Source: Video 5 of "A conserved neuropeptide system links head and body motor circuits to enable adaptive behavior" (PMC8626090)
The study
The authors examine how NLP-12, a worm neuropeptide related to mammalian cholecystokinin, acts through two receptors, CKR-1 and CKR-2, to influence movement on food and during local searching after food is removed. They use mutants, overexpression, cell ablation, light stimulation and calcium imaging.

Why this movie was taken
It shows a transgenic animal carrying high levels of ckr-1 in the SMD neurons, which are motor neurons supplying head and neck muscles. The printed label reads "SMD ckr-1(OE)", where OE means overexpression; the caption does not say which of two promoters was used. Single panel, greyscale transmitted-light view with no fluorescent marker: one dark worm crawls on an agar plate with bacterial food, and grooves on the surface are crawling tracks. Behaviour assays generally used 1-day-old adults. The caption calls it a 20-s video sped up 4×; whether 20 s is real or playback time is unclear. No clock or scale bar is visible.

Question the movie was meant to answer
What do the posture and path of a freely crawling worm look like when ckr-1 is overexpressed in the SMD neurons?

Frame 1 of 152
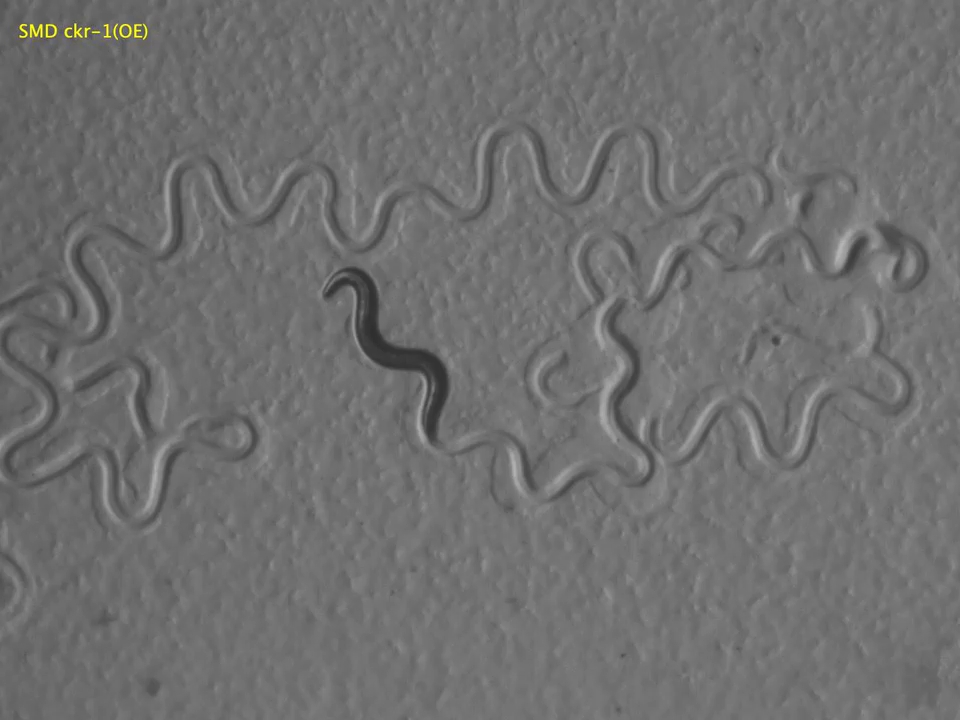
The worm crawls by passing dorsoventral bends from head to tail, as body-wall muscle shortens on one side while the opposite side relaxes. It lies on its side on agar, so these bends show as a flat S. The head starts each wave and steers. In other work, the four cholinergic SMD neurons drive dorsal or ventral head and neck muscles and help set bend depth and turning, while NLP-12 comes largely from DVA, a stretch-sensitive neuron in the tail. Extra CKR-1 in SMD should make these cells more responsive to NLP-12, so the experiment asks whether that alone deepens head bending and reshapes the path.

At this moment the animal is probably moving forward: a fresh groove trails from its tapered tail, and unmarked food lies ahead of the other end, which I take as the head. The head and neck are curled back into a hook, a sharper bend than those in the midbody, consistent with strong one-sided contraction of neck muscle. The older grooves hold steep waves, hooks and small loops, suggesting repeated deep bending and reorientation, probably by this worm. One still posture cannot separate a lasting change from an ordinary head swing, and no control is shown.

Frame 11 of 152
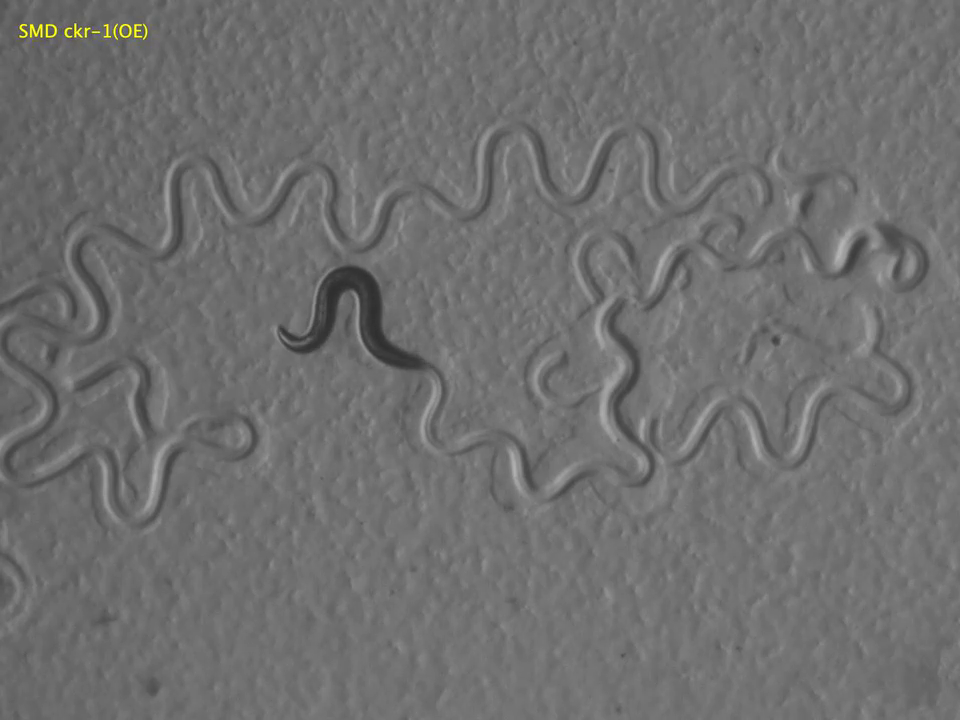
The worm is crawling forward, which confirms the earlier guess about which end is the head: the hooked end leads into unmarked food while the tail withdraws along its fresh groove. The original neck bend stays almost fixed on the agar as the body slides through it, becoming a deep hairpin farther back. Meanwhile the head swings into an opposite hook. The bend therefore travels tailward along the animal with little slip, turning muscle contraction into forward thrust.

This reversal implies that neck-muscle contraction switched sides, probably with activity alternating between dorsal and ventral SMD cells. In other work, stretch coupling among body motor neurons makes each region follow the bend ahead of it, so a strong SMD-driven neck bend could also deepen the trunk wave. Two successive sharp bends, on opposite sides, fit stronger drive to both sides better than a fixed one-sided bias, but one cycle without a control cannot assign this to CKR-1.

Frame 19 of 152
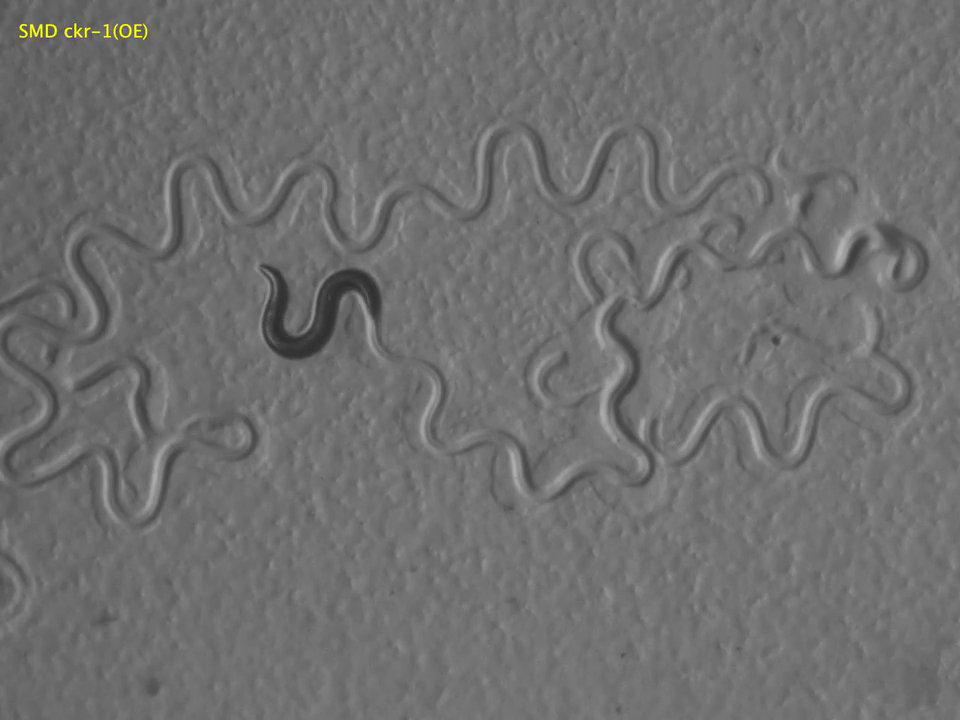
The worm keeps crawling forward and completes a second deep bend, opposite to the first, before the head switches sides again. Neck muscle on one side first holds its contraction while the head advances, so the small hook grows into a broad U. The nose then quickly flicks outward, starting a third bend. The U now occupies the anterior trunk, while the first hairpin has passed to the rear and the tail is being drawn through it.

Slow deepening followed by a quick switch suggests that a bend builds to a limit before the opposite side takes over. In other work, the dorsal SMD cells (SMDD) sense head bending through two TRPC channels (PMC6010301), which could help time that switch on at least one side. Extra CKR-1 may strengthen or prolong SMD output, letting each bend grow further; RMD neurons could also drive the nose flick. Much of the forward travel goes into sideways excursions, so net progress is short. Deep bends on both sides further weaken a one-sided bias.

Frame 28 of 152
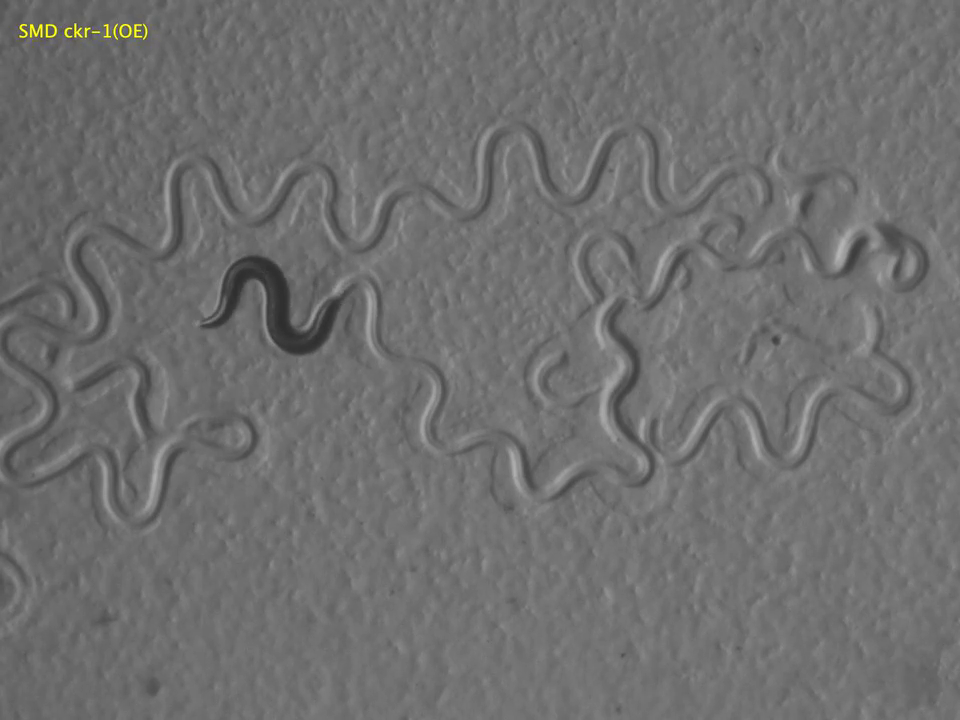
The worm keeps crawling forward and completes its third alternating bend. Neck muscle on the newly active side first curls the nose over, then the head advances into a steep arch, and finally the nose flicks outward to begin a fourth bend. The previous U stays nearly fixed on the agar while the body slides through it, so it now lies in the rear trunk, and the tail has almost left the first hairpin.

The head has switched sides after about the same number of frames as last time, so the rhythm is holding while each bend stays deep. This suggests that extra CKR-1 raises the gain of SMD output without disrupting the left-right alternation or its passage down the trunk. The arm of this arch is somewhat shorter than that of the U, so bend depth still varies from cycle to cycle. Feedback could add to this: in other work DVA responds to body stretch, so deep trunk bends might promote NLP-12 release onto the sensitized SMDs, though this movie cannot show it.

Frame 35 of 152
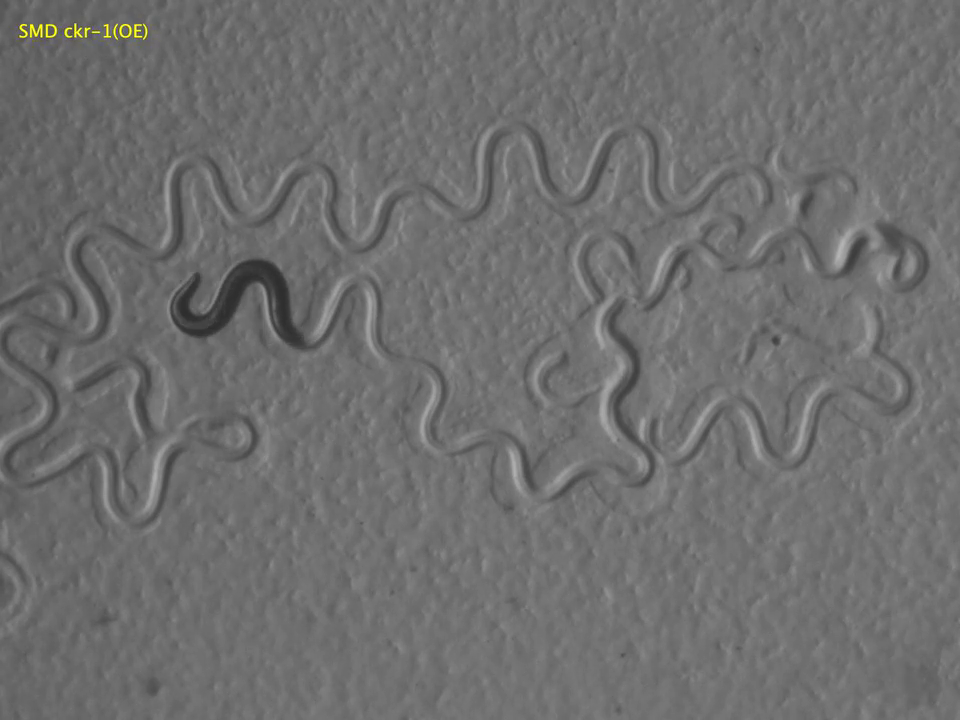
The worm is deepening its fourth bend while still crawling forward. Neck muscle on the newly active side keeps shortening, so the small outward flick grows step by step into a tight hook, and the nose turns until it points back toward the animal's own trunk. The contraction is not confined to the nose: the curve extends into the neck as the head advances, which fits sustained SMD drive better than a brief RMD-like flick alone. RMD could still help curl the tip.

Behind the head, the arch stays fixed on the agar as the trunk slides through it, and the tail has left the first hairpin and reached the rear U. The trunk wave therefore keeps travelling normally while the head bends strongly, so the exaggeration has not stalled forward crawling. The head may now be entering a sharper turn, or the hook may open into another broad U, as an earlier one did.

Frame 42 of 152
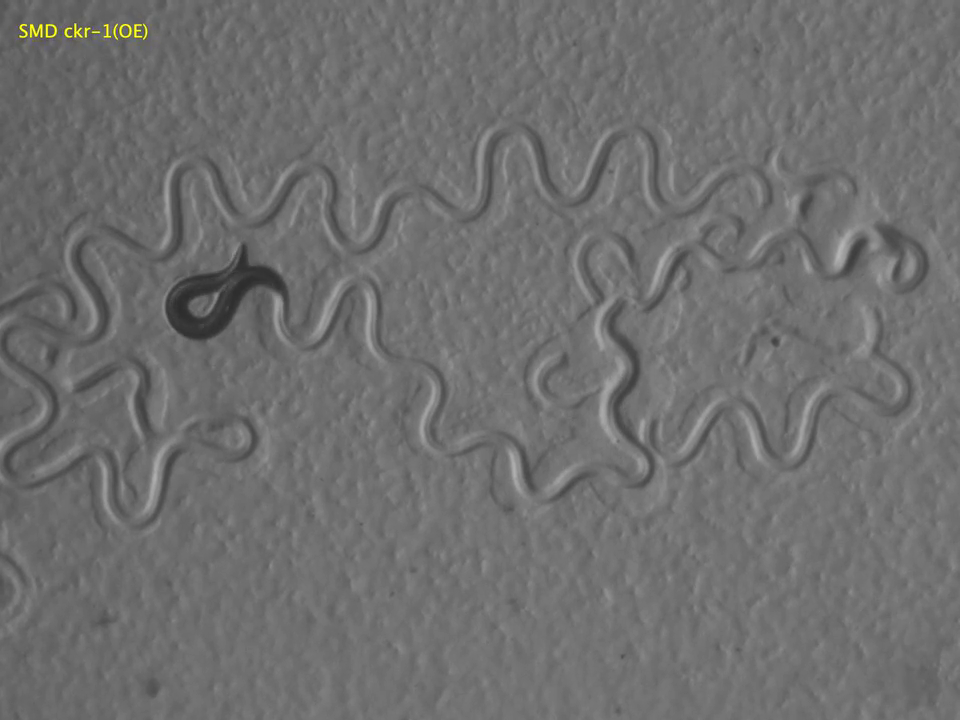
The worm's fourth bend becomes a full loop turn. Neck muscle on one side keeps shortening well past the depth at which earlier bends switched, bringing the head against its own trunk and settling the earlier question in favour of a sharper turn. The head then slides along the outer side of the previous bend rather than crossing the body, and the nose emerges beyond the contact point. The worm enters the turn while crawling forward, as the tail keeps advancing along its groove, whereas in other work omega turns often follow a reversal. Prolonged SMD output, sensitized by extra CKR-1, could turn an ordinary head swing into this turn. RIV neurons may also contribute: in other work SMD cells are linked to the amplitude of deep turns and RIV to their ventral bias (PMC5030097), but dorsal and ventral sides cannot be told apart here.

Once past the contact point, the nose angles away from the loop's curl, perhaps as the opposite neck muscles take over. If so, side-switching is delayed rather than lost. The teardrop loop among the older grooves suggests such turns recur, though wild-type worms loop too.

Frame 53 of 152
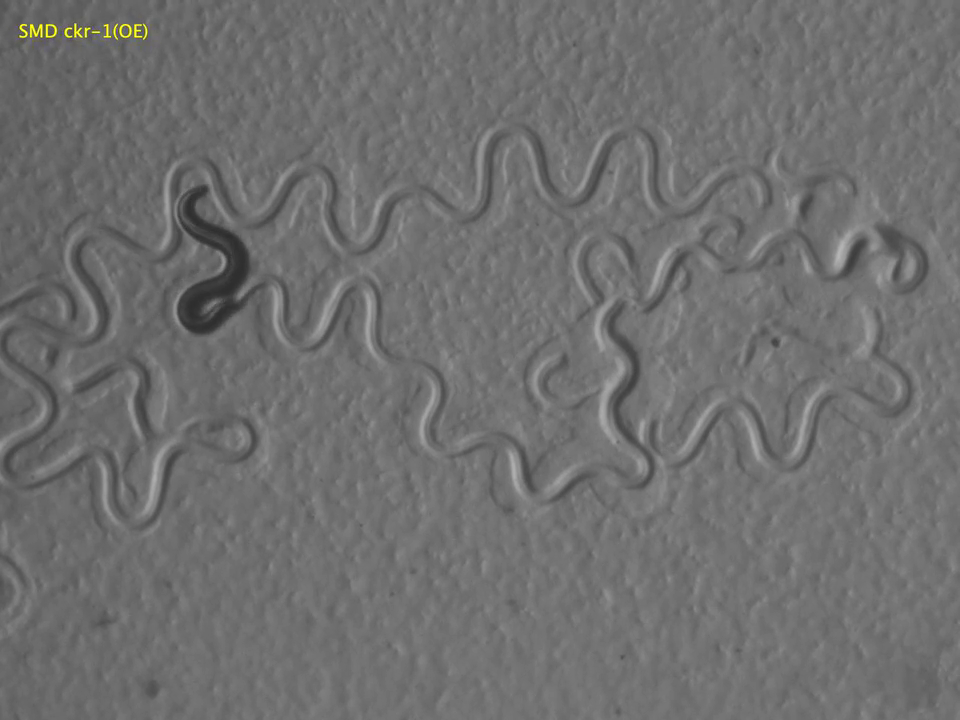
The worm comes out of its deep turn still crawling forward and resumes alternating head bends, now heading roughly at right angles to its earlier path. Neck muscle opposite the loop takes over, curling the nose into a fifth bend, and later the nose flicks back to start a sixth on the loop's own side. As the tail is drawn past the contact point, the loop opens into an S, as expected if the head had only slid along its trunk.

Side-switching was therefore delayed, not lost: the loop bend held about one and a half times as long as the fifth (roughly 14 against 8-9 frames). Excess CKR-1 may occasionally let SMD output outlast its usual limit, with opposing SMDs then restoring the rhythm. The trunk passes the tight bend tailward without a reversal, so body-wall coupling carries even this extreme curvature. The newest hook lies inside an old groove, whose walls may help guide it, making it weaker evidence for SMD drive.

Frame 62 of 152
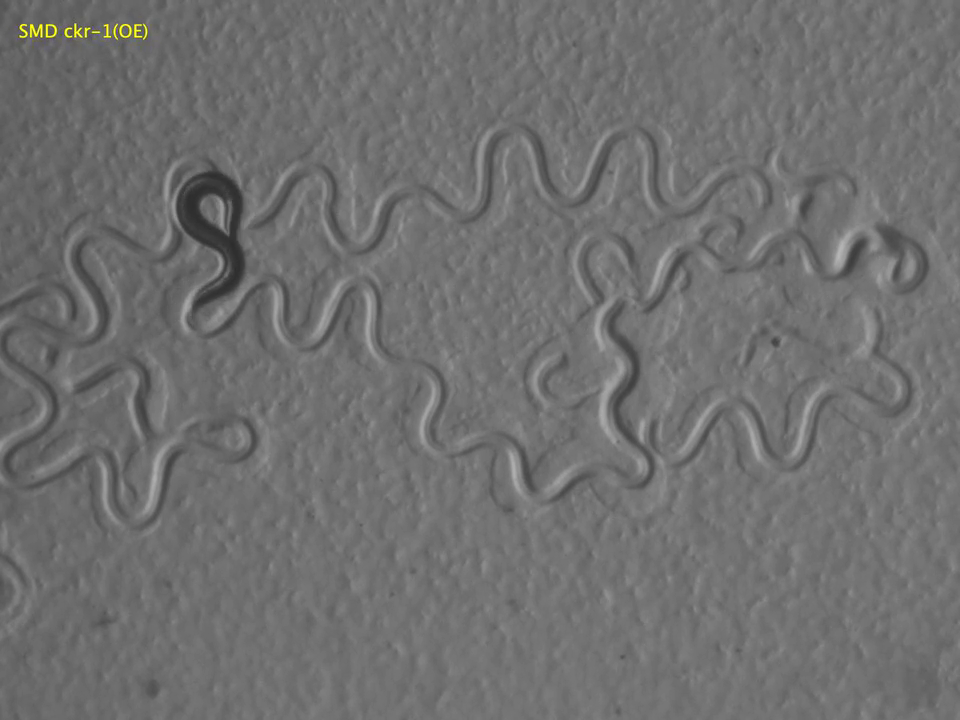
The worm swings its sixth bend into a second closed loop turn, again without reversing. The contraction comes in two steps: neck muscle first curls the head over in an arch, the nose then briefly straightens outward while the neck keeps its bend, and a second curl on the same side swings the nose back to meet the animal's own trunk. The nose crosses the old groove while it is straightened and then turns away instead of following it, so groove guidance, my earlier caution, cannot explain the final curl. Meanwhile the tail is being drawn through the first loop's track, so the trunk wave still runs normally.

Both loops fall on the same side, with a more open bend between them. Alternation persists, then, but the extreme bends may favour one side, which qualifies my earlier case against a bias. In other work, deep turns are mostly ventral, with SMD cells linked to their amplitude and RIV cells to their ventral bias (PMC5030097); extra CKR-1 could amplify that existing asymmetry, though ventral cannot be identified here. Two close loops keep the animal in one small area, a path resembling local search.

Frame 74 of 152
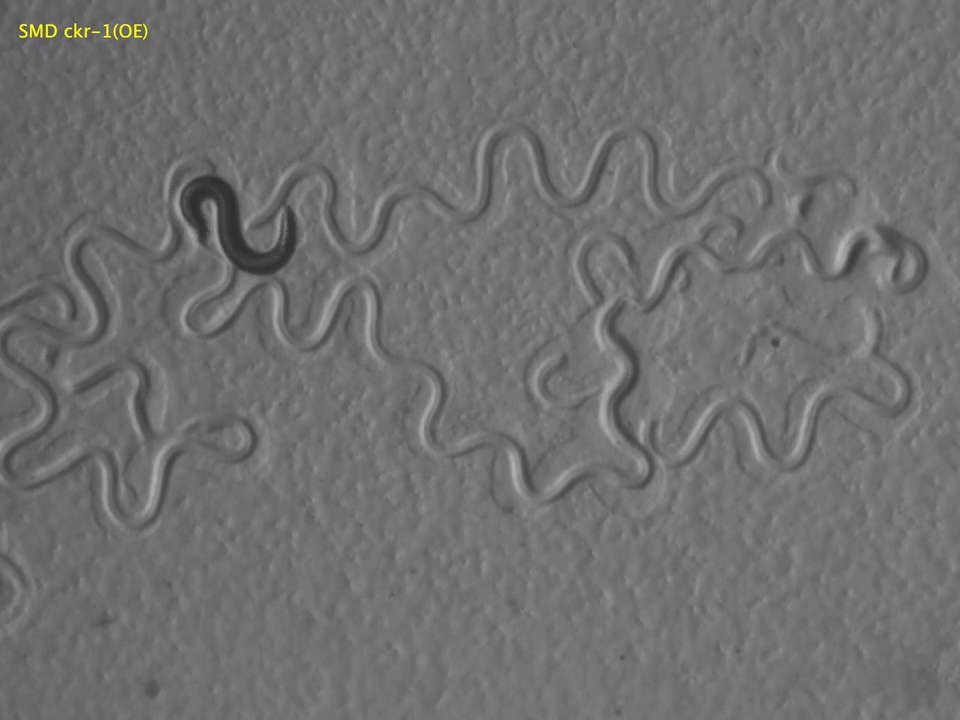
The worm escapes its second loop by switching neck-muscle contraction to the opposite side, still crawling forward. The head first slides past its own trunk, then the nose flicks outward in a brief step, and a seventh bend builds more gradually into a deep U. As with the first loop, delayed side-switching recovers without a reversal, so opposing SMD drive can probably still override the prolonged contraction. Proprioceptive feedback or RMD input could also time that switch.

The trunk follows the loop's track almost without slip, and the tail is drawn up through the contact point, letting the loop open into an S. Extreme head bending is therefore still being passed along the body as orderly thrust.

The U is deep but on the side opposite both loops, so a strict one-sided amplification looks less likely, although only the other side has closed into loops so far. The outward flick begins before the nose reaches the neighbouring old groove, so groove guidance does not explain the switch.

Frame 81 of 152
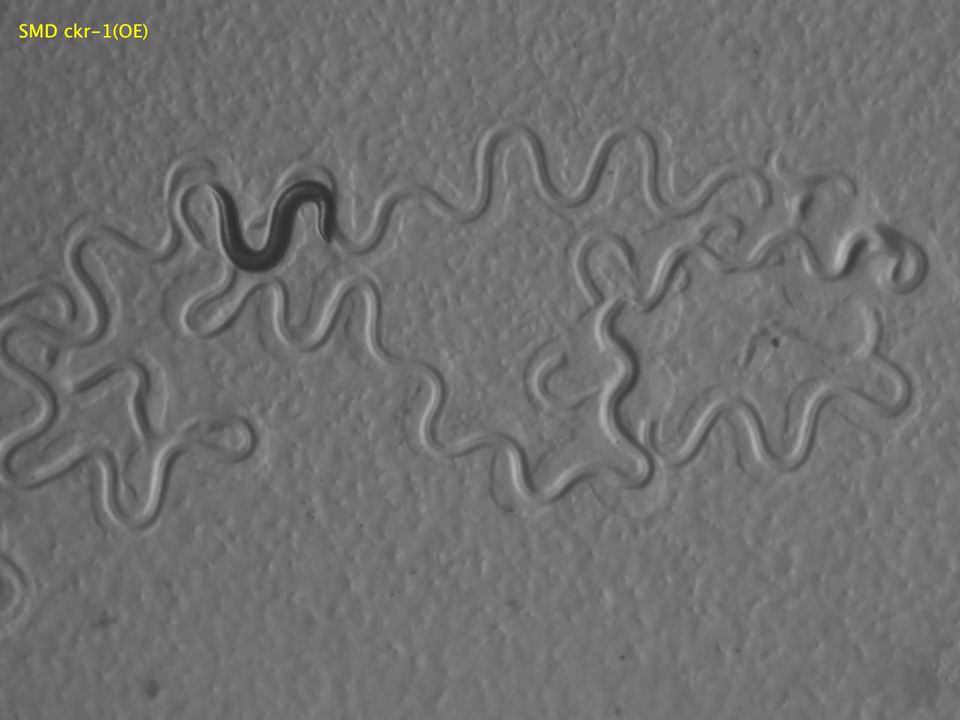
The worm switches neck-muscle contraction again and makes its eighth bend, which has not closed into a loop so far. Early on the nose tips outward from the deep U; within a few frames the newly active side curls it over into an arch, and by the end the nose points back down alongside the neck. The tip's inward hook has eased by then, while the arch is held in the neck. The sixth bend showed the same easing at the nose before it curled again, so this one could still close or switch sides.

By alternation this bend falls on the same side as both loops, so its outcome will test the suspected bias. Nose and neck again behave separately, which fits brief RMD-like control of the tip over more sustained SMD drive, probably strengthened by extra CKR-1. The arch lies along an old groove, whose wall may be shaping the curl.

The U stays fixed on the agar as the trunk slides through, and the tail leaves most of the loop-side arch behind as an empty track. The whole body is again a steep, open wave, so forward propulsion continues normally after the turn.

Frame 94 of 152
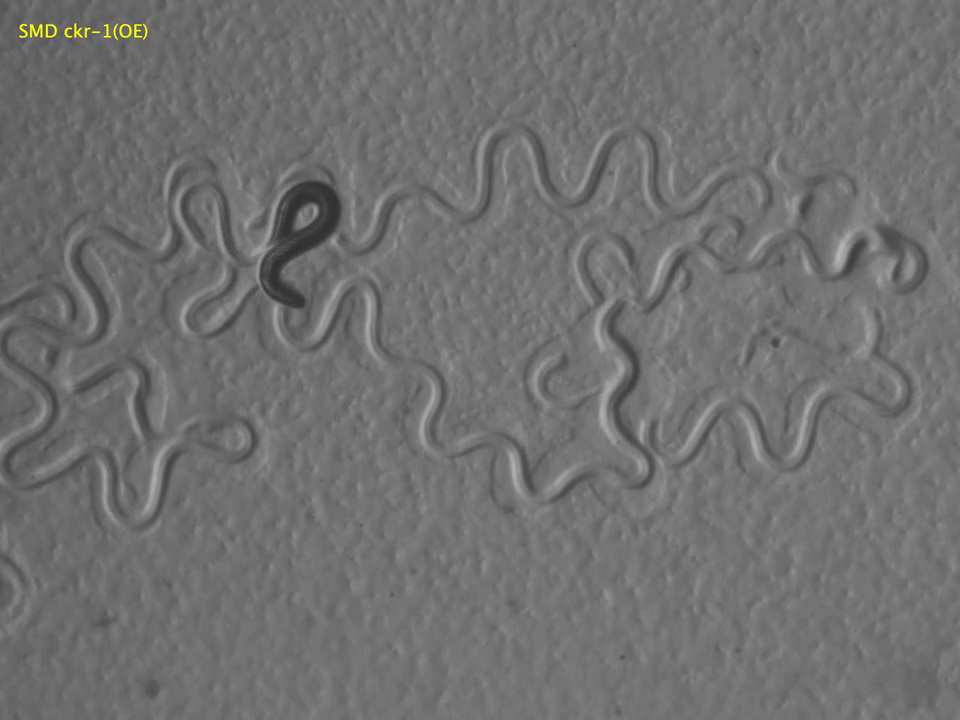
The worm turns its eighth bend into a third closed loop. After the easing at the tip, neck muscle on the same side shortens again, quickly bringing the nose under the arch and against the trunk. The head leaves the old groove to do this, so the groove wall did not limit the curl. The sixth bend also closed after its nose first straightened, so a second contraction on the same side may be what tips a deep swing into a loop.

The head then slides along its own trunk before contraction switches sides: the nose angles away, and a ninth bend steadily curls the opposite way. The body may mechanically guide the head during the slide, so prolonged SMD output need not account for the whole delay.

Bends four, six and eight have all looped on one side, while five and seven stayed open, which strengthens a side bias. Extra CKR-1 may amplify an existing dorsoventral asymmetry in SMD or RIV drive. The tail is still drawn forward to the contact point without a reversal, and the head now returns to previously crossed food, keeping the search local.

